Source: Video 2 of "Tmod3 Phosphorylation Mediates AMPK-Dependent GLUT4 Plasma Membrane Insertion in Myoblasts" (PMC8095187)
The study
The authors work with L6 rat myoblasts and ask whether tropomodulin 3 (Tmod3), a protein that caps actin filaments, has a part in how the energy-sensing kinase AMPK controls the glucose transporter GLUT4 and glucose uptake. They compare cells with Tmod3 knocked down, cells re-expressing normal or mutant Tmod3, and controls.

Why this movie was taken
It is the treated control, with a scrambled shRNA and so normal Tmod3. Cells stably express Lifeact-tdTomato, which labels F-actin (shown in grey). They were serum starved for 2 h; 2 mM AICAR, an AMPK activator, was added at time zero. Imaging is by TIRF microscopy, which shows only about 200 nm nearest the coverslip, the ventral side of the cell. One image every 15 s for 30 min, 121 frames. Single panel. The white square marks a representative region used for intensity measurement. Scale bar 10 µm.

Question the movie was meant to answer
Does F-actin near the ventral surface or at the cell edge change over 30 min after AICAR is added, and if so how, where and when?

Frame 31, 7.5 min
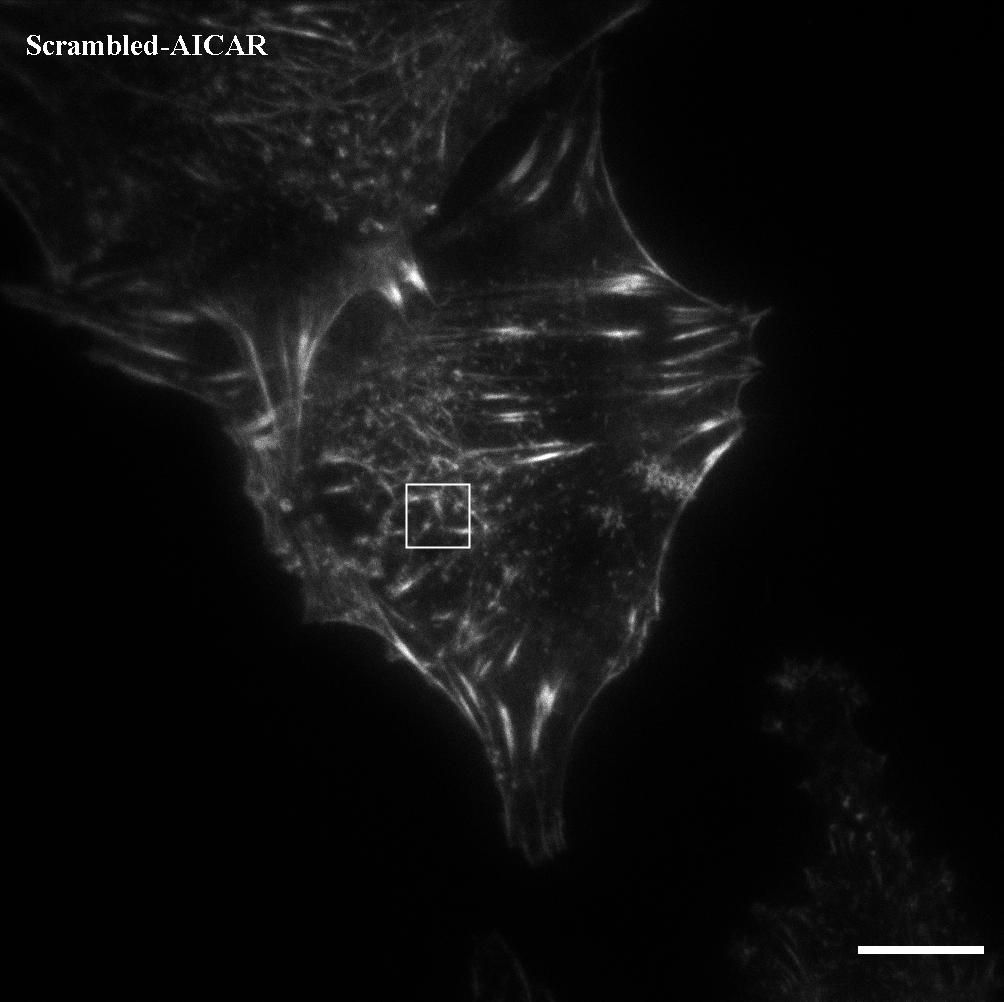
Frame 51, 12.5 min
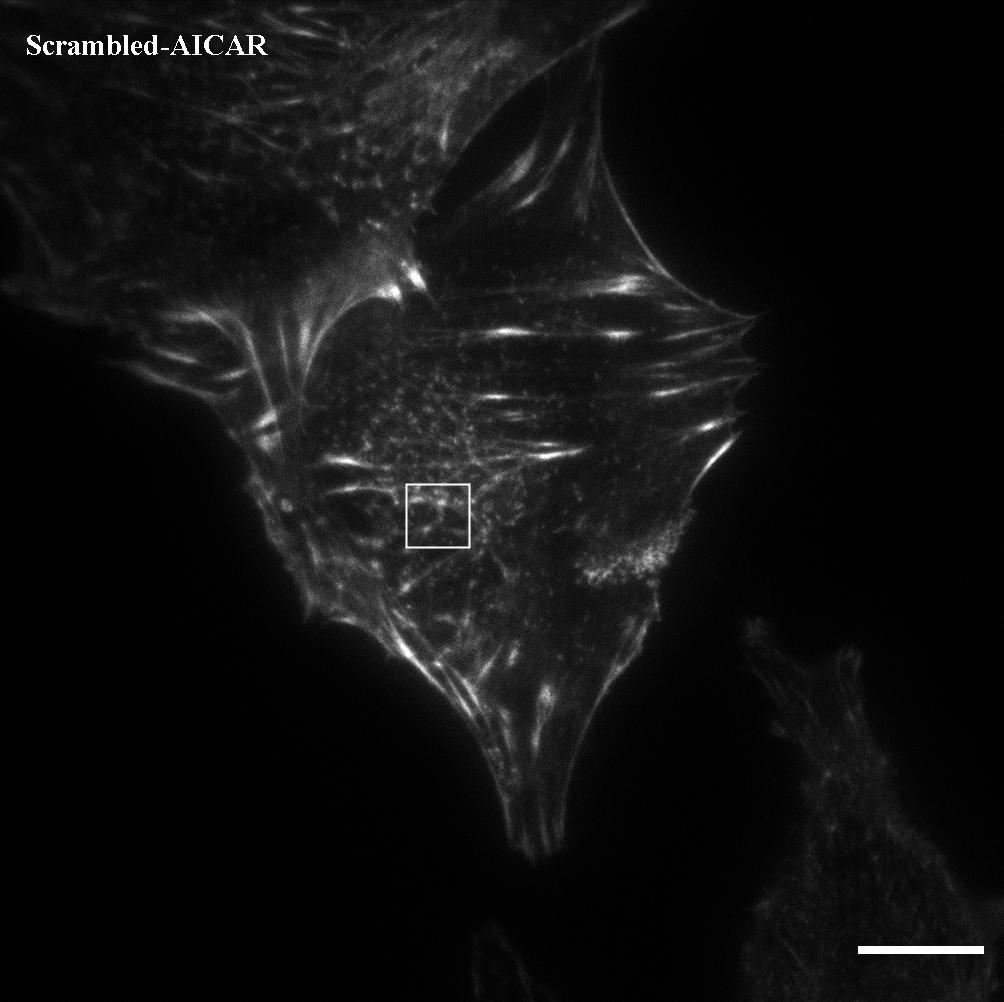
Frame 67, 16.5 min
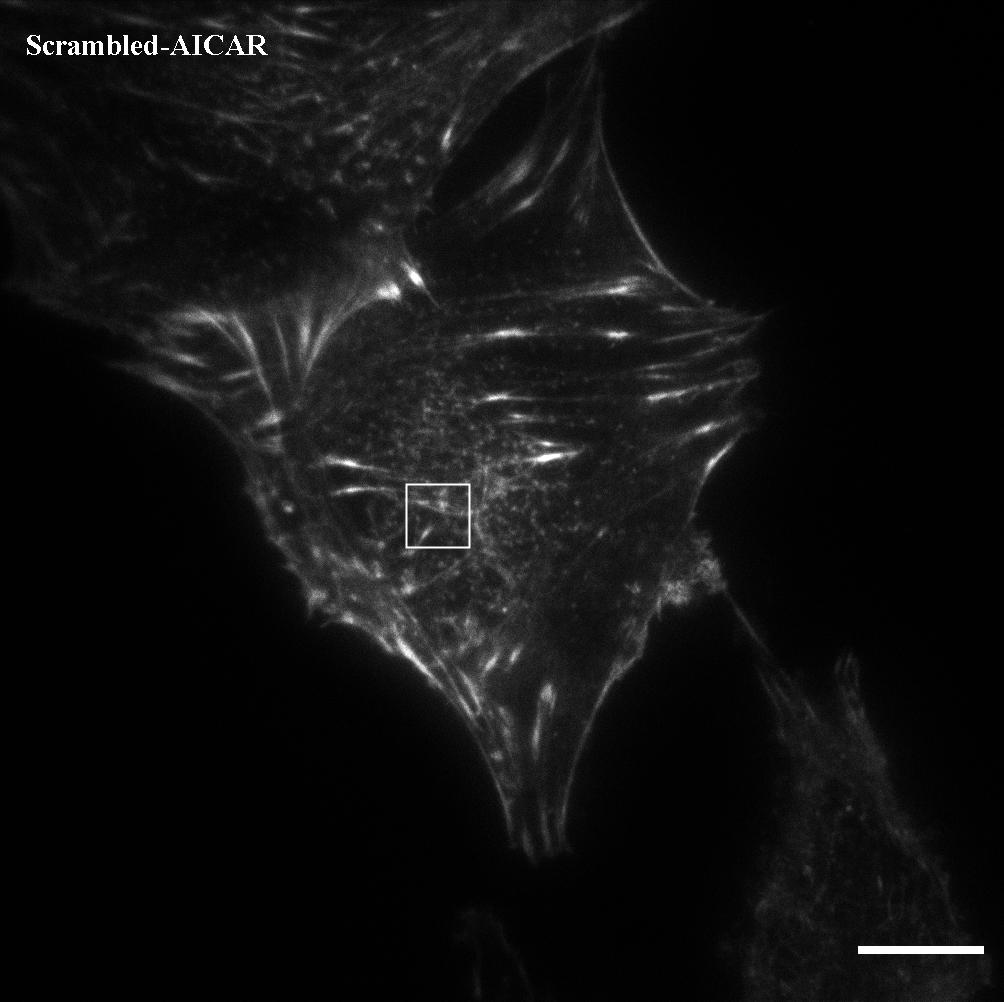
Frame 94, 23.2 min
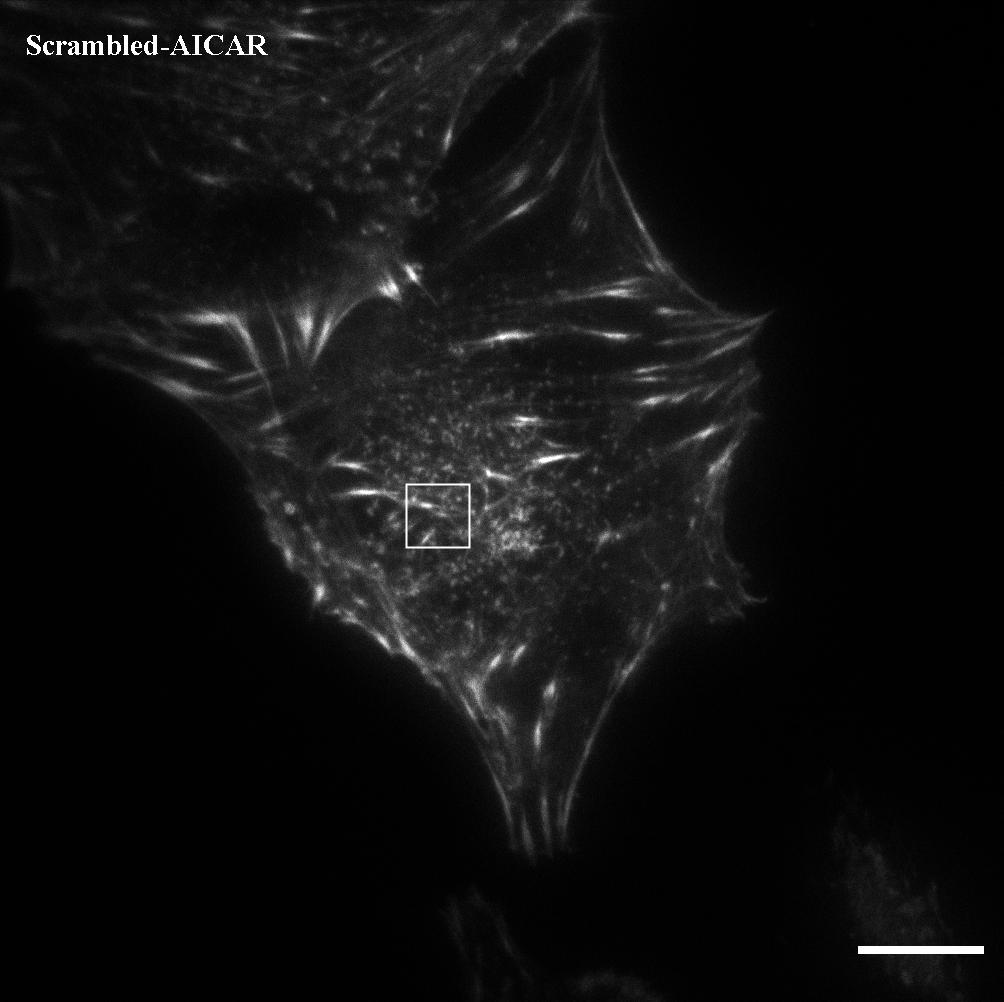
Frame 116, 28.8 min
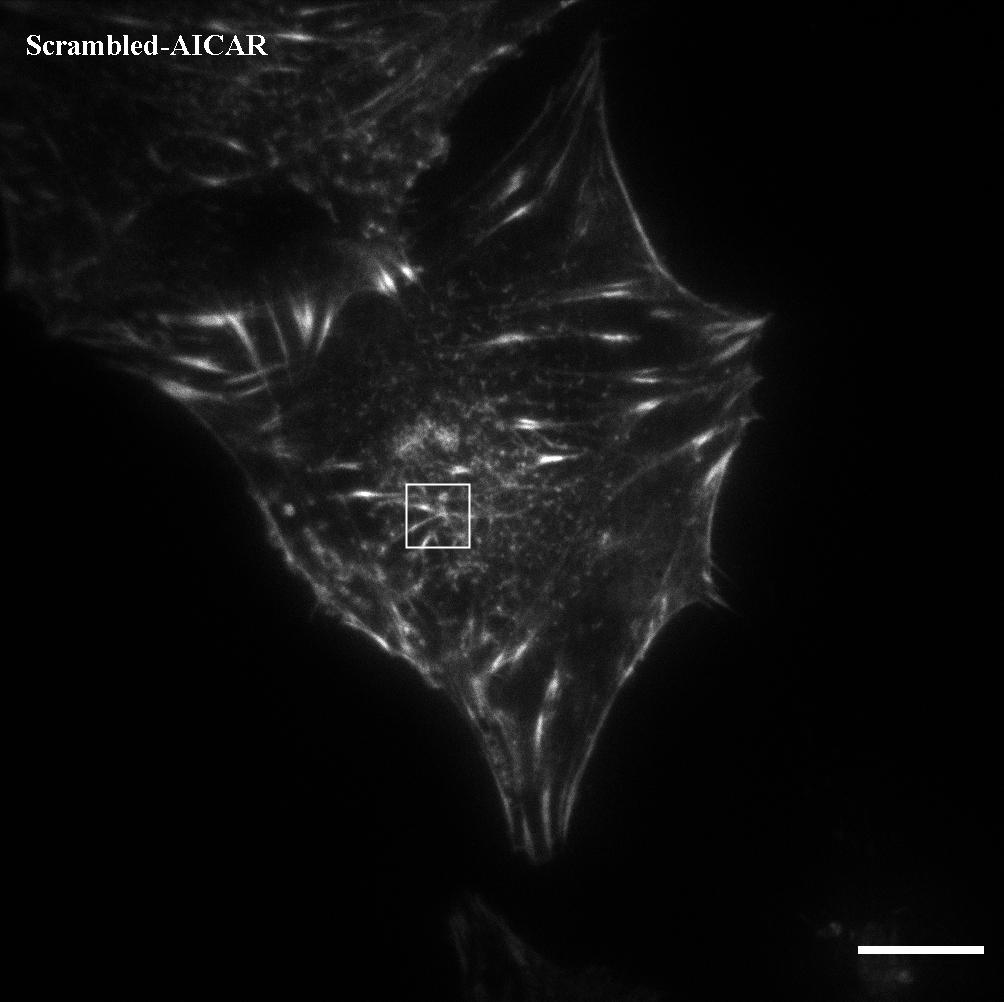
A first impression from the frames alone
A large bundle fades in place while the nearby margin creeps forward and deeper bundles take over. Seen in the kymograph: the main bundle stays in position yet loses about three quarters of its signal, mostly at 6-18 min. A second bundle dims too. The margin moves outward about 2 µm at 9-22 min and stays there, and two bundles further inside brighten after about 18 min. No actin burst is seen at this margin. Inference: the cell moves contractile load inward, and lower edge tension lets the margin advance slowly. Alternatively, the wave could draw actin from bundles, since the fading overlaps its lifetime. Bleaching does not explain the opposite changes.

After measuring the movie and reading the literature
Fading actin bundle mostly shifted inward
A bright actin bundle that seemed to fade in place in one cell was in fact shifting 1 to 2 micrometres inward while shrinking, so a fixed measuring line exaggerated its loss, and the nearby concave edge flattened outward as one edge of an untreated cell also did.

The tests that would decide the proposed mechanism, traction and an adhesion marker, cannot be run on this movie, and my own check of a broad sliding account came out against it: of 28 reliably tracked peripheral bundles here, 5 moved inward, 4 outward and 19 hardly moved. What follows is about one margin of one cell.

The first reader used a fixed vertical line. On it the main bundle falls about 75%, as described. The bundle runs across that line, so motion along its length is hidden. At columns further in, its signal rises (x=608, 75 to 156), and the second bundle behaves alike (109 to 173). Template tracking, with a forward-backward check and a static control, puts the inward shift at 1.15 and 1.04 µm. The second bundle's box signal barely changes; the main bundle's falls about 47% and its bright area shrinks from 4.9 to 0.8 µm2. So 2 of 2 fading bundles moved, and one also partly disassembled. 'Fades in place' is wrong, but a real loss of about half remains. Sliding and treadmilling cannot be told apart.

The claim that deeper bundles take over is uncertain. Their signal rises on the line while it falls nearer the edge, which suggests arrival from outside, but tracking of individual bundles did not confirm it. One gains about 40% in its box and the other loses about 20%.

The margin advance is real, about 2 µm on the line and 1.1 µm perpendicular. It is a concave arc flattening, radius about 14 to 36 µm, with no loss of its own actin. Where arc radius equals line tension over surface tension, lower line tension alone would give the opposite. Lower surface tension or a moved anchor would fit; neither was tested.

The wave idea is weak but not excluded: some loss precedes the wave and some follows it, yet the largest drop coincides with it.

In five other movies inward-moving bundles outnumber outward ones, significantly in two, one of them untreated. One untreated cell has a flattening arc. This gives no sign of an AICAR effect. The source paper's two figures for this experiment plot averaged intensity only. Inward sliding with disassembly is known (PMC11217342), as are tension-balanced arcs (PMC8391736). I score it low: ordinary bundle dynamics, overstated by a fixed line.

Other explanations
1. Load handed inward and lower edge tension (reader): about 7%. No force data. Under R = line tension/surface tension (PMC8391736) a flatter arc means a higher ratio, so lower line tension alone predicts the opposite; lower surface tension or a moved anchor could flatten it. In its favour: the main bundle does lose about half its signal and the lower deep bundle gains about 40%.
2. Wave draws actin from the bundle: about 7%. Area falls 4.9 to 3.9 µm2 by 4 min before the wave signal at 8-10 min, though it is back at 4.3 at 6-8 min, so this early fall is weak evidence; it goes on 2.1 to 0.8 after the wave ends at 18 min. The largest drop (4.3 to 2.1, 8-18 min) does coincide with the wave. Coincidence in one cell; not excluded as a minor part.
3. Rise out of the TIRF layer: about 10% as part of the residual loss. Neighbours stay bright; no epifluorescence.
4. Bleaching, drift, saturation, display: under 3%.
5. AICAR- or Tmod3-specific effect: about 5%; inward bundle motion is significant in untreated 1A and a flattening arc occurs in untreated 1C.

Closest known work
Nearest, opened in part: PMC11217342: adhesions slide centripetally and disassemble. Same: inward shift with shrinkage. Differs: optogenetic KANK1 trigger, HT1080 cells, adhesion marker and force measured.
PMC8391736, opened in part: concave actin arcs, R = line tension/surface tension. Differs: U2OS on micropatterns, stationary shapes.
PMC4714978, opened in part: AICAR 25 µM, 16 h, U2OS, early stress-fibre maturation through VASP. Differs in cell, dose, time.
Left as new: only this cell type and treatment, from one cell. Not opened: PMC3312244, PMC10482382.

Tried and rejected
A check point tracker as evidence that fixed points mislead generally: withdrawn. Random starts also end above a quarter of the real-spot start value in 53% (main) to 73% of cases, against 87-92% for real spots, because the tracker climbs to any bright spot.
'Inward in 5 of 5 movies' from the nearest-centroid tracker: replaced; n was 3-11 and the main movie gave -0.22 µm; checked version in a check.
'Deep bundles slid 3.6 µm': narrowed; tracking did not confirm it.
Arc fits in 1D, 2A and 2B: several traces jump, not used.
Drift, bleaching, saturation: do not explain it.

